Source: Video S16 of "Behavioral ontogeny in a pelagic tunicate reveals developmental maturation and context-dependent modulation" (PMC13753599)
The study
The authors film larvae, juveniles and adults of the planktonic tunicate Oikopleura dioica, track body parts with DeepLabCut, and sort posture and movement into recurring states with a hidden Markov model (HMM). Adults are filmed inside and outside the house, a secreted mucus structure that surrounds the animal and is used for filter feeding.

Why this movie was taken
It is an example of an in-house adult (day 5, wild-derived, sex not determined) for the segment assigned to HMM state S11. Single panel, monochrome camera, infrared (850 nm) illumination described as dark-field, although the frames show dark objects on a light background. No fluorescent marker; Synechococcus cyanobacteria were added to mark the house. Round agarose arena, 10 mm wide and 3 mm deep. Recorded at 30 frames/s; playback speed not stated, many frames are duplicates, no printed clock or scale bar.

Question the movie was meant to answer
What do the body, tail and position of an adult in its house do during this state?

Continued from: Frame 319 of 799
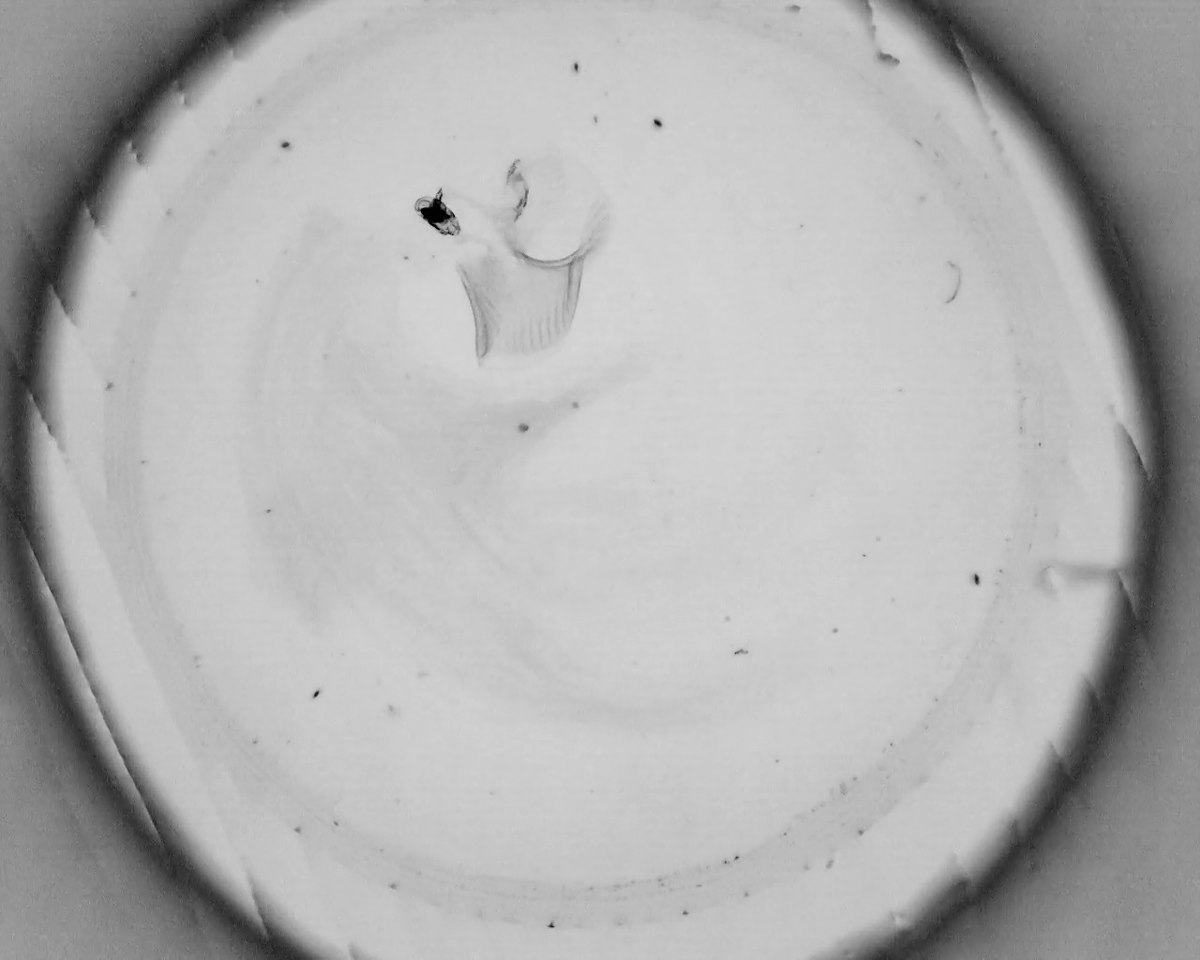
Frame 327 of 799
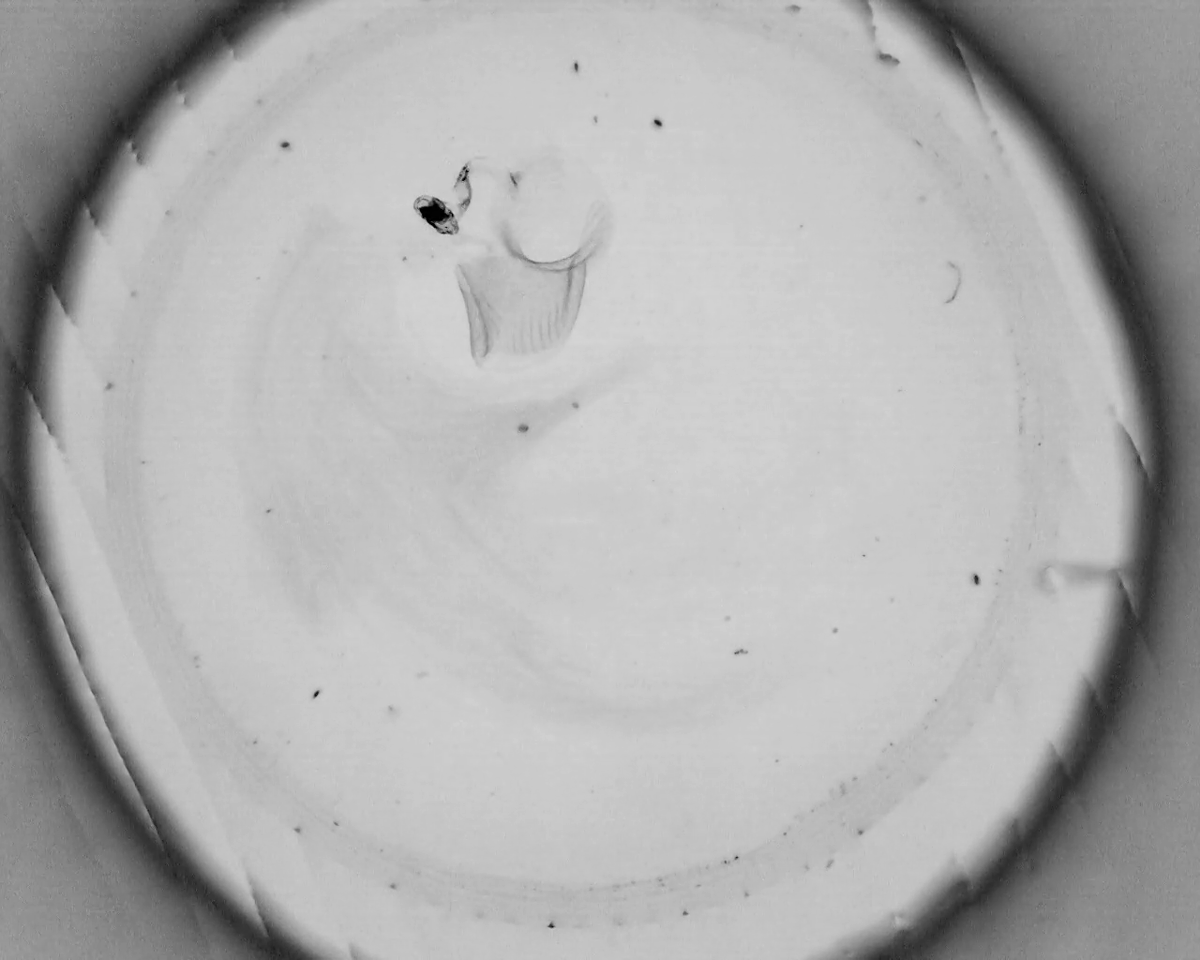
The tail muscles are driving full bending waves again after the lapse just before this interval, and in this closely spaced sequence the bends run from trunk to tip. The dark bend starts against the chamber wall with the base slightly raised, then becomes a trough deeper inside the chamber with the base steep. A new bend appears beside the trunk with the base low, is next seen farther out, and is followed by another beside the trunk. This order is what alternating left and right contraction, delayed along the notochord, would produce. Strobing could mislead on its own, but the order agrees with the restart near frame 223.

The filter widens steadily by about 4%, without an evident pulse at each stroke, so the compliant house seems to refill over several beats. The trunk rocks slightly with the beat, probably as recoil. Trunk and house keep their place, so the tail beats without appreciable swimming.

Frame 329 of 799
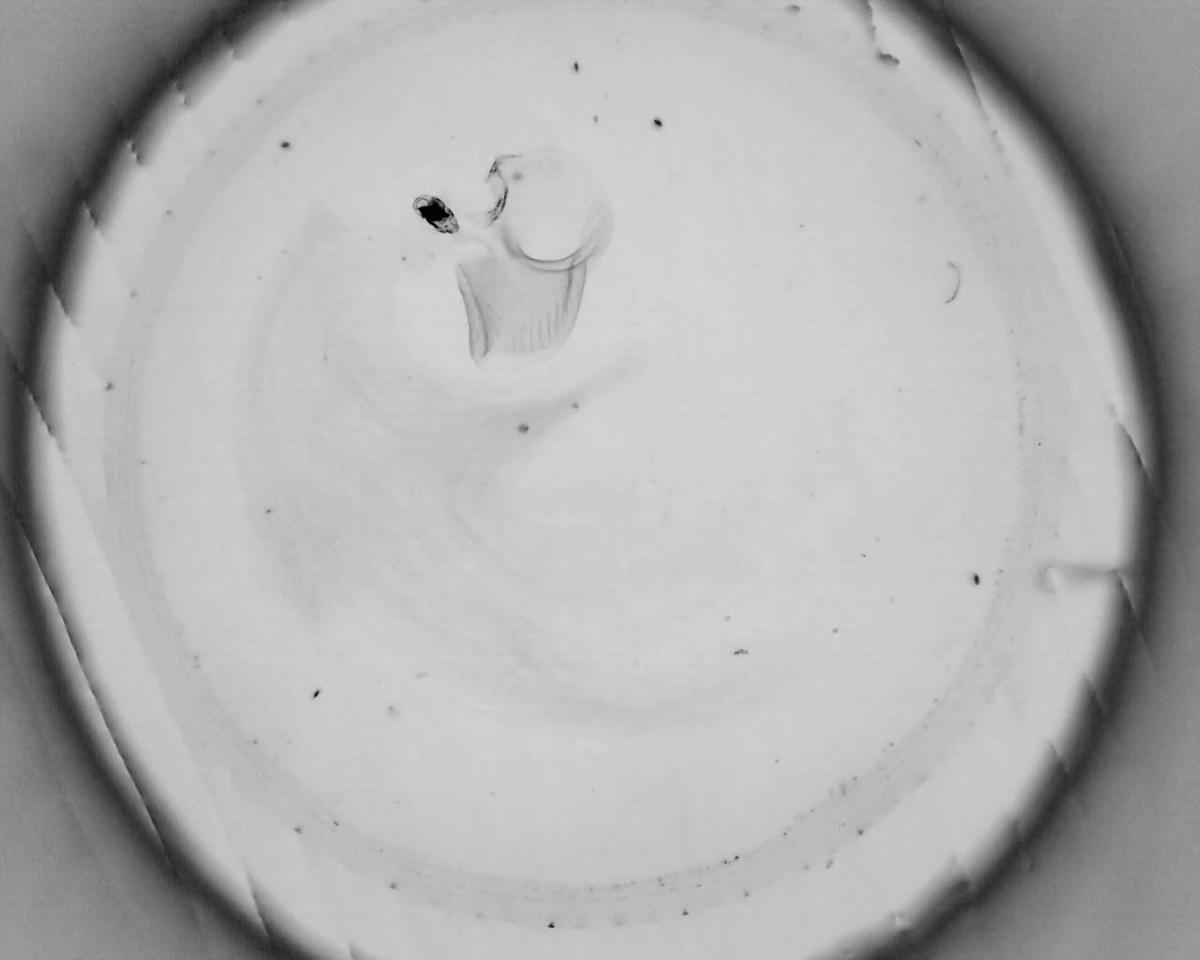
The tail muscles carry the bend onward in what looks like one step of the beat. The dark bend beside the trunk is replaced by a similar curve against the tail-chamber wall, more than half a trunk length farther out. The stretch joining it to the trunk fades, and the sharp distal streak gives way to a faint spot. This fits a contraction wave passing from trunk to tip, with the ribbon-like tail twisting so that different sections turn edge-on. One step cannot exclude strobing, but it agrees with the way the wave restarted from the base near frame 223.

The trunk and filter hardly respond: the trunk keeps its place and tilt, the filter's ribs and near wall are unchanged, and only the chamber rim shifts slightly. This supports the reading that the filter follows the running strength of pumping over several beats, not each stroke. Probably the compliant house and the water inside it damp much of the tail's motion.

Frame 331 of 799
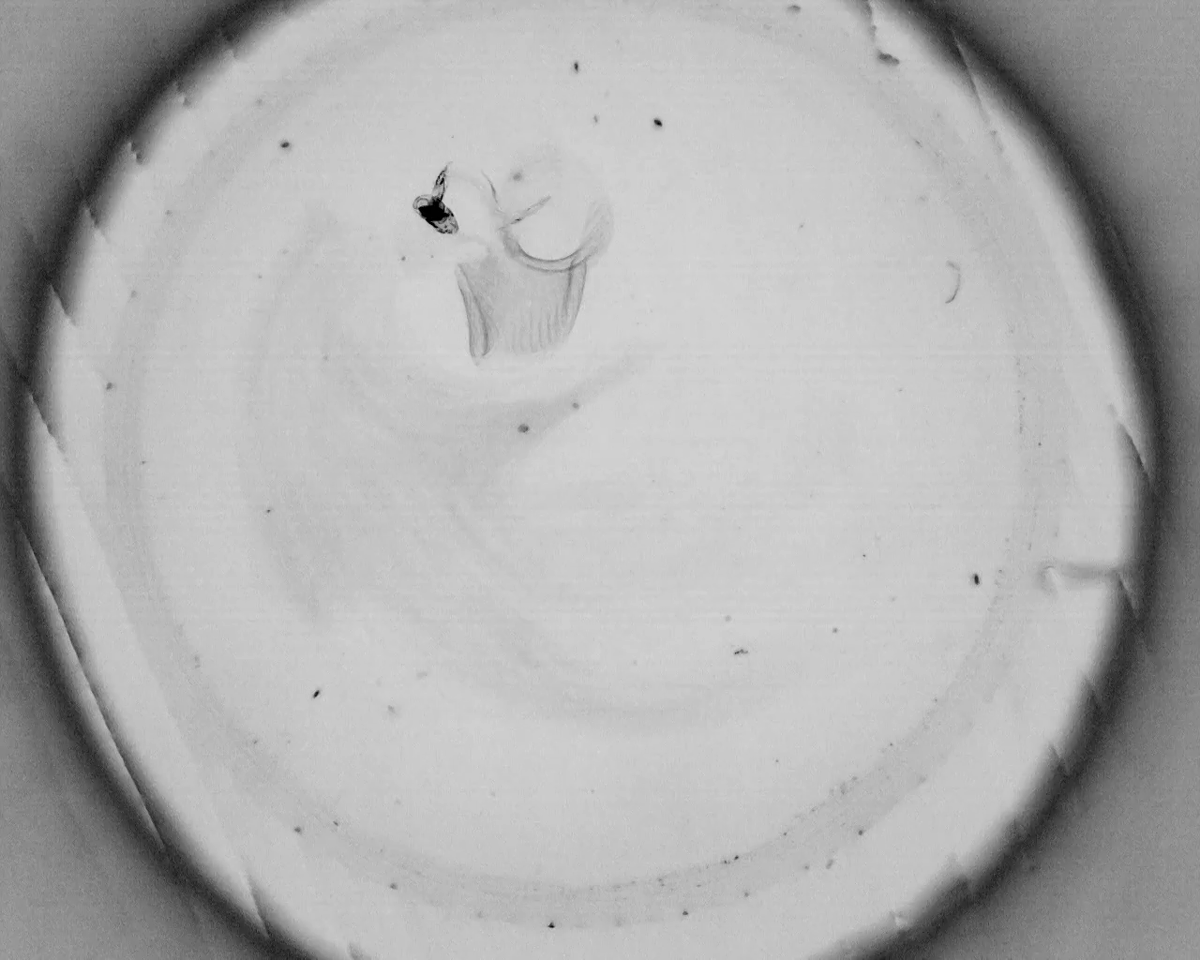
The tail muscles begin a new half-wave at the trunk while the previous bend travels on, which completes the step begun in the last note. The tail base, low and faint before, now stands steeply up from the trunk. Beyond it the tail arches over, descends along the tail-chamber wall into a trough beside the filter, and turns up again in a straight distal stretch. The trough is probably the earlier wall bend carried farther from the trunk, while the arch is the opposite bend following it. This is the trunk-to-tip order expected from alternating left and right contraction along the notochord, though strobing remains possible.

The trunk keeps its place and almost its exact tilt despite this large swing of the base. The filter is now about as wide as at any time since the pause at frame 219, and its ribs and walls hold their shape. A well-filled house probably braces the animal while the tail pumps water.

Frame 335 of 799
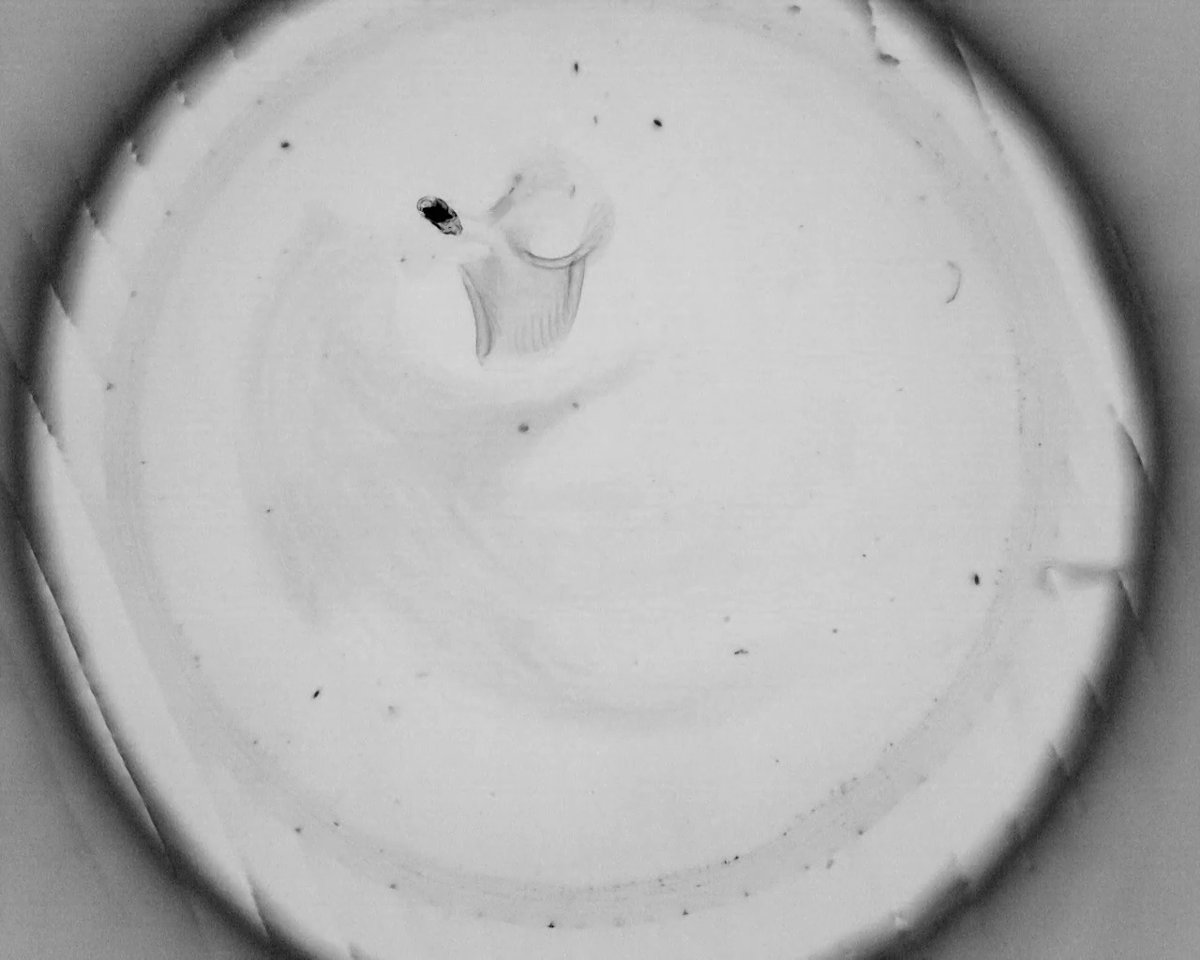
The tail muscles carry the existing bend outward, then falter, and the house draws in slightly. At first the base stays raised while the trough sharpens into a V farther inside the tail chamber, with a shorter stretch beyond it, supporting a trunk-to-tip wave. A few frames later the raised base and trough are gone. Only a short dark stretch near the chamber wall and a small distal mark remain, so the tail has flattened into a low, faint arch with most of its ribbon face-on.

In that same moment the trunk steps toward the filter by about a tenth of its length, and the filter narrows by about 4% as its near wall sharpens into a concave band. This is another of the brief relaxations, about 22 frames after the one near frame 311, so it is more likely a weakened or skipped stroke with a small loss of house pressure than an ordinary phase of the beat. The faint spot in the chamber holds its place while the tail moves, so it is probably a particle on the house, not the tail tip.

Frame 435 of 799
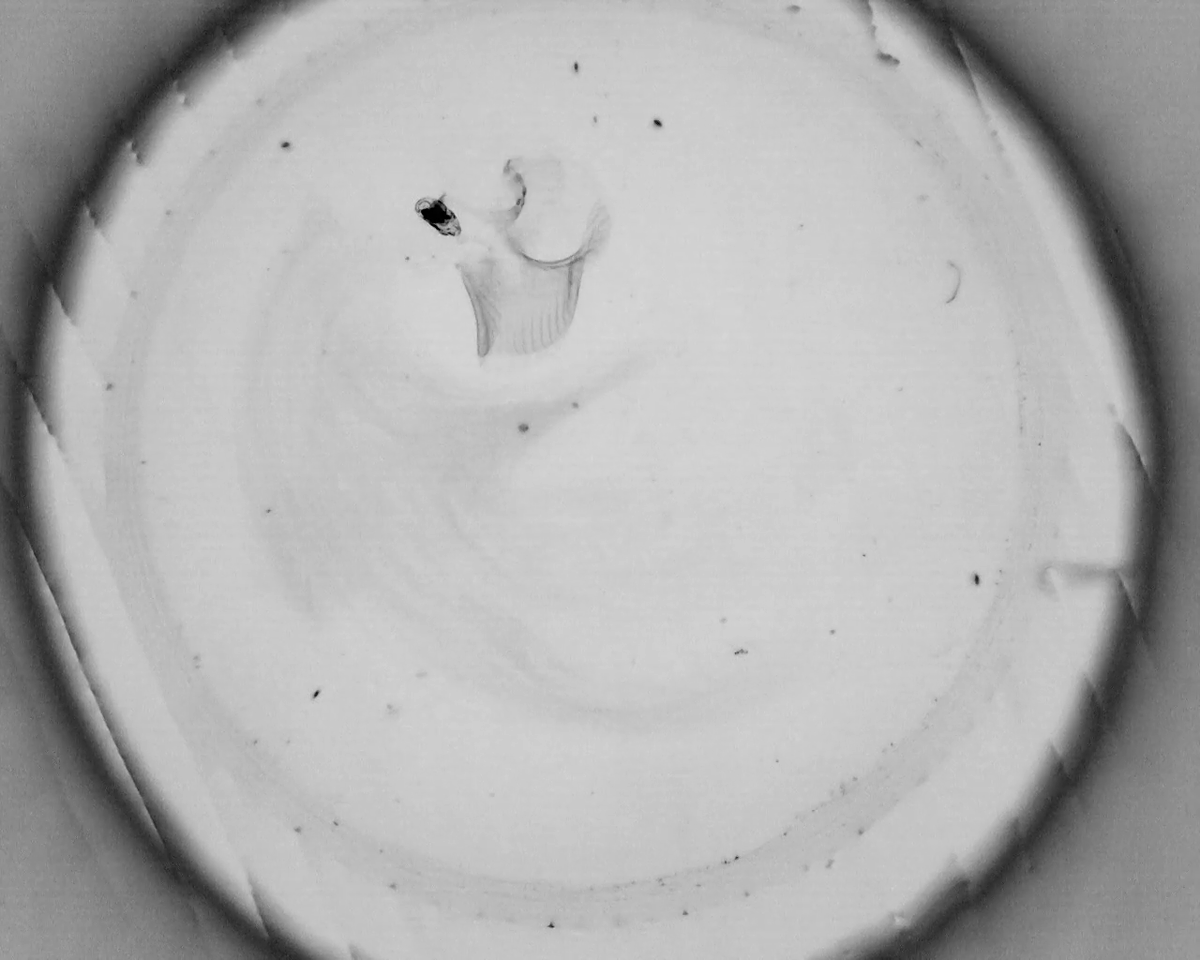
The animal keeps pumping in bouts, with brief lapses in the beat that let the house relax. Between lapses the tail repeats the same wave: a dark bend beside the trunk, then against the chamber wall, then an arch and trough with the base raised. Such close repetition suggests a stable motor rhythm. Flattened strokes recur near frames 357, 381 and 423, and each comes with a small step of the trunk toward the filter and a narrower filter.

The lapse from about 381 to 391 is the strongest since frame 219. For several strokes the tail stays shallow, at one moment as a long pale stretch ending in a dark distal bend, and the filter narrows by about an eighth before full strokes refill it. A lapse of several weak strokes therefore lowers the house more than a single one, as expected if elastic walls leak down whenever pumping falls short. The pale stretch also supports the idea that the tail ribbon fades where it lies face-on.

The last lapse is just over by the end, so the filter is again slightly narrow and its ribs clear. Trunk and house barely travel.

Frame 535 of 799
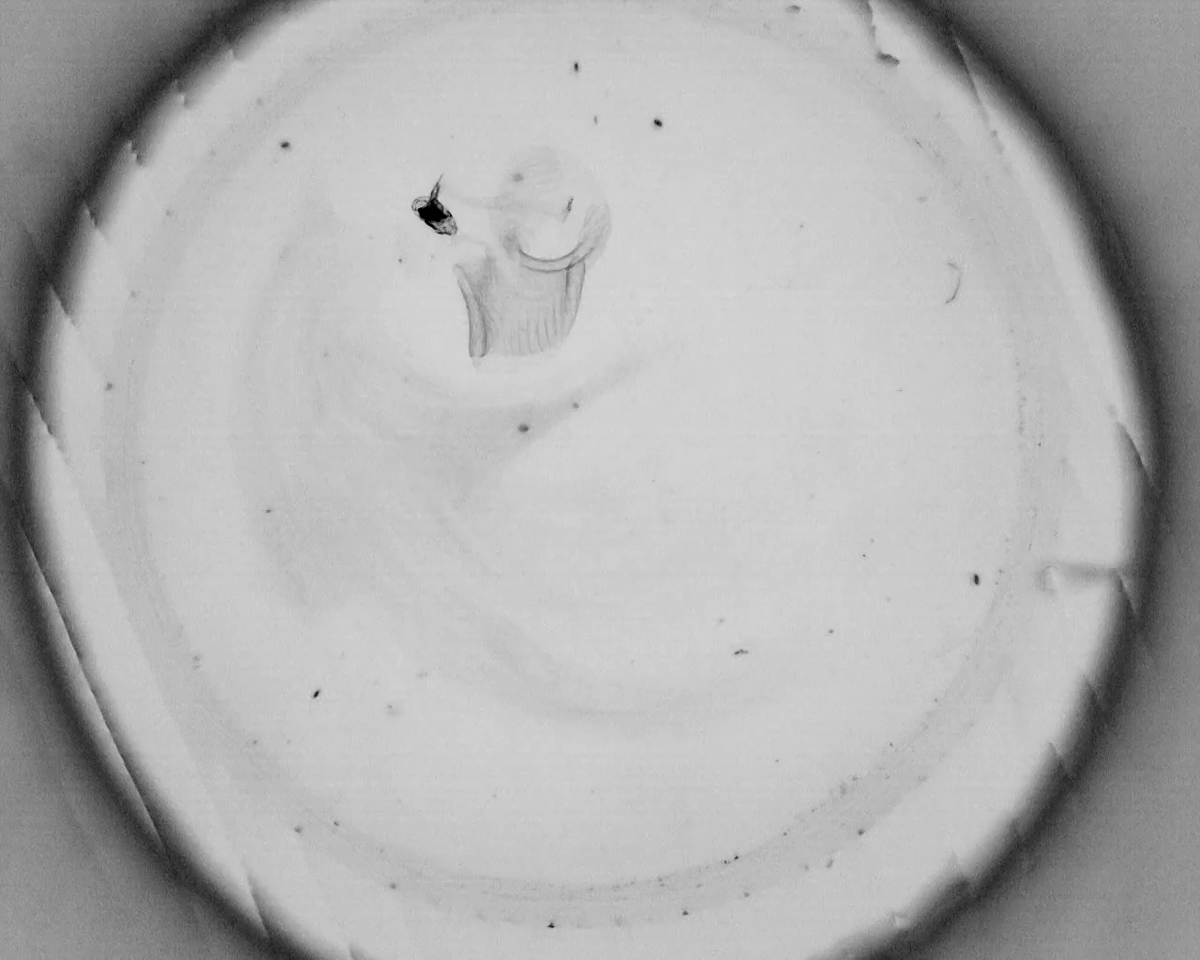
The tail muscles keep the bending wave going in bouts while the animal holds its place. Full waves, with a raised base, a pronounced arch and trough and a straight distal stretch, are broken near frames 455, 483 and 505 by a flattened stroke, in which the tail runs as a low arch or gentle slope to a short dark streak across the chamber. The lapses are now about 22 to 30 frames apart, roughly four to six beats.

At each lapse the trunk steps toward the filter and the filter narrows by about 5%; both recover before the next. The filter ends broad, with its near wall and chamber rim doubled, although the tail is faint and sloping. This is the end of a refilling bout, and the previous lapses show narrowing following the weak stroke by an image or two, so the broad filter does not argue against the link.

The pale ribbon can now be followed from base to streak, supporting the view that it fades where it lies face-on. The fixed chamber spot reappears once the tail no longer covers it, again fitting a particle on the house.

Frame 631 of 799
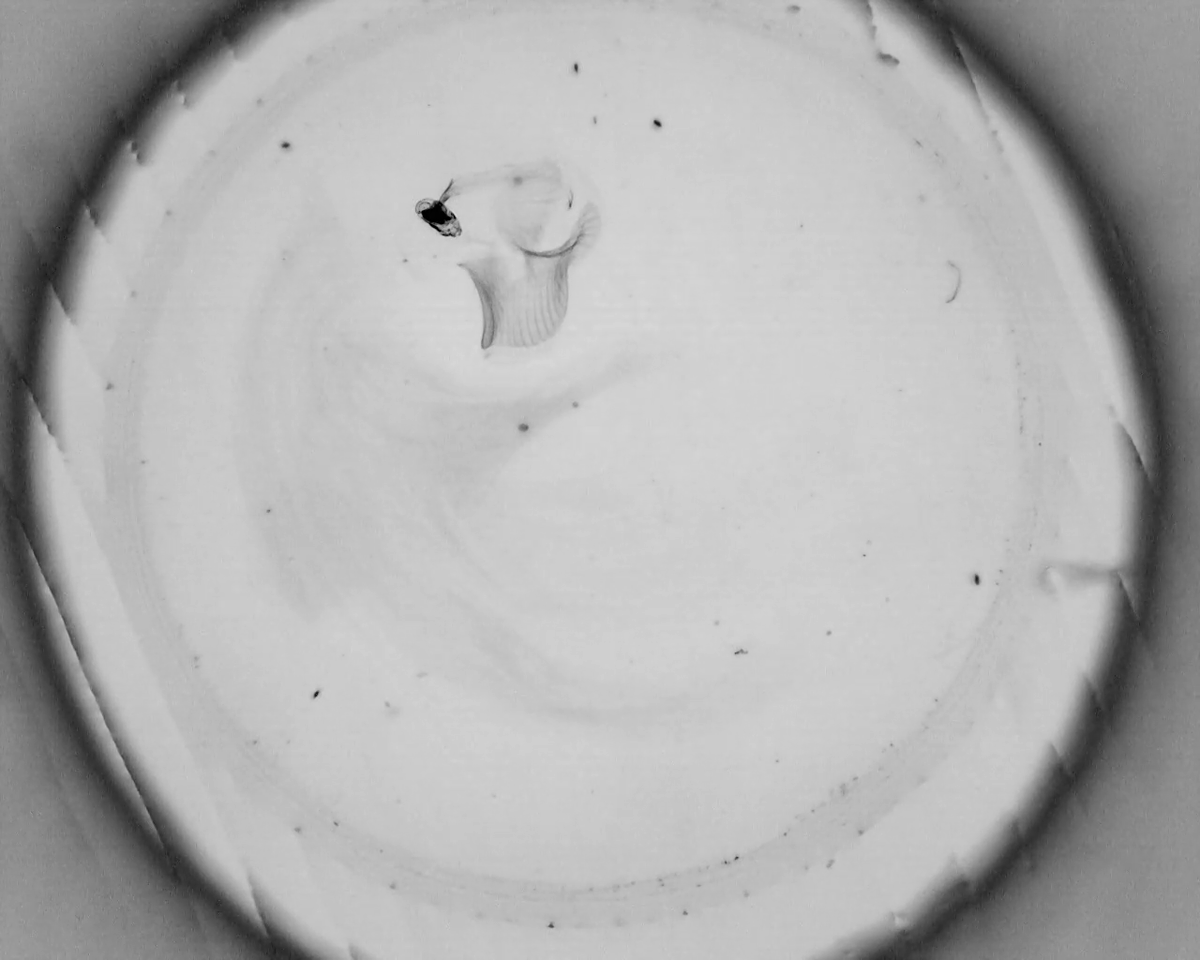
The tail muscles stop beating late in this interval, and the house sags inward as pumping pressure probably falls. At first the pattern of bouts continues, with flattened strokes near frames 537, 563 and 590 that each let the filter narrow slightly and refill. The last full bend lies beside the trunk at 601. The tail then flattens into one broad, pale arch with a short dark streak at its far end, and from about 609 it holds that posture.

The filter narrows by more than a tenth within ten frames of the last bend and by nearly a fifth by the end. It also shortens, its near wall and chamber rim draw in, and the trunk first steps toward it. This begins like the brief lapses but is not rescued by a new stroke, so the house sinks below any level seen since beating filled it at the start. Shrinkage from several sides fits elastic recoil of a house held open by flow better than simple tilting, though tilt may contribute. In other work on this species, beating is punctuated by tail arrests, during which the house depressurises and the stretched filter mesh shortens (PMC10688231).

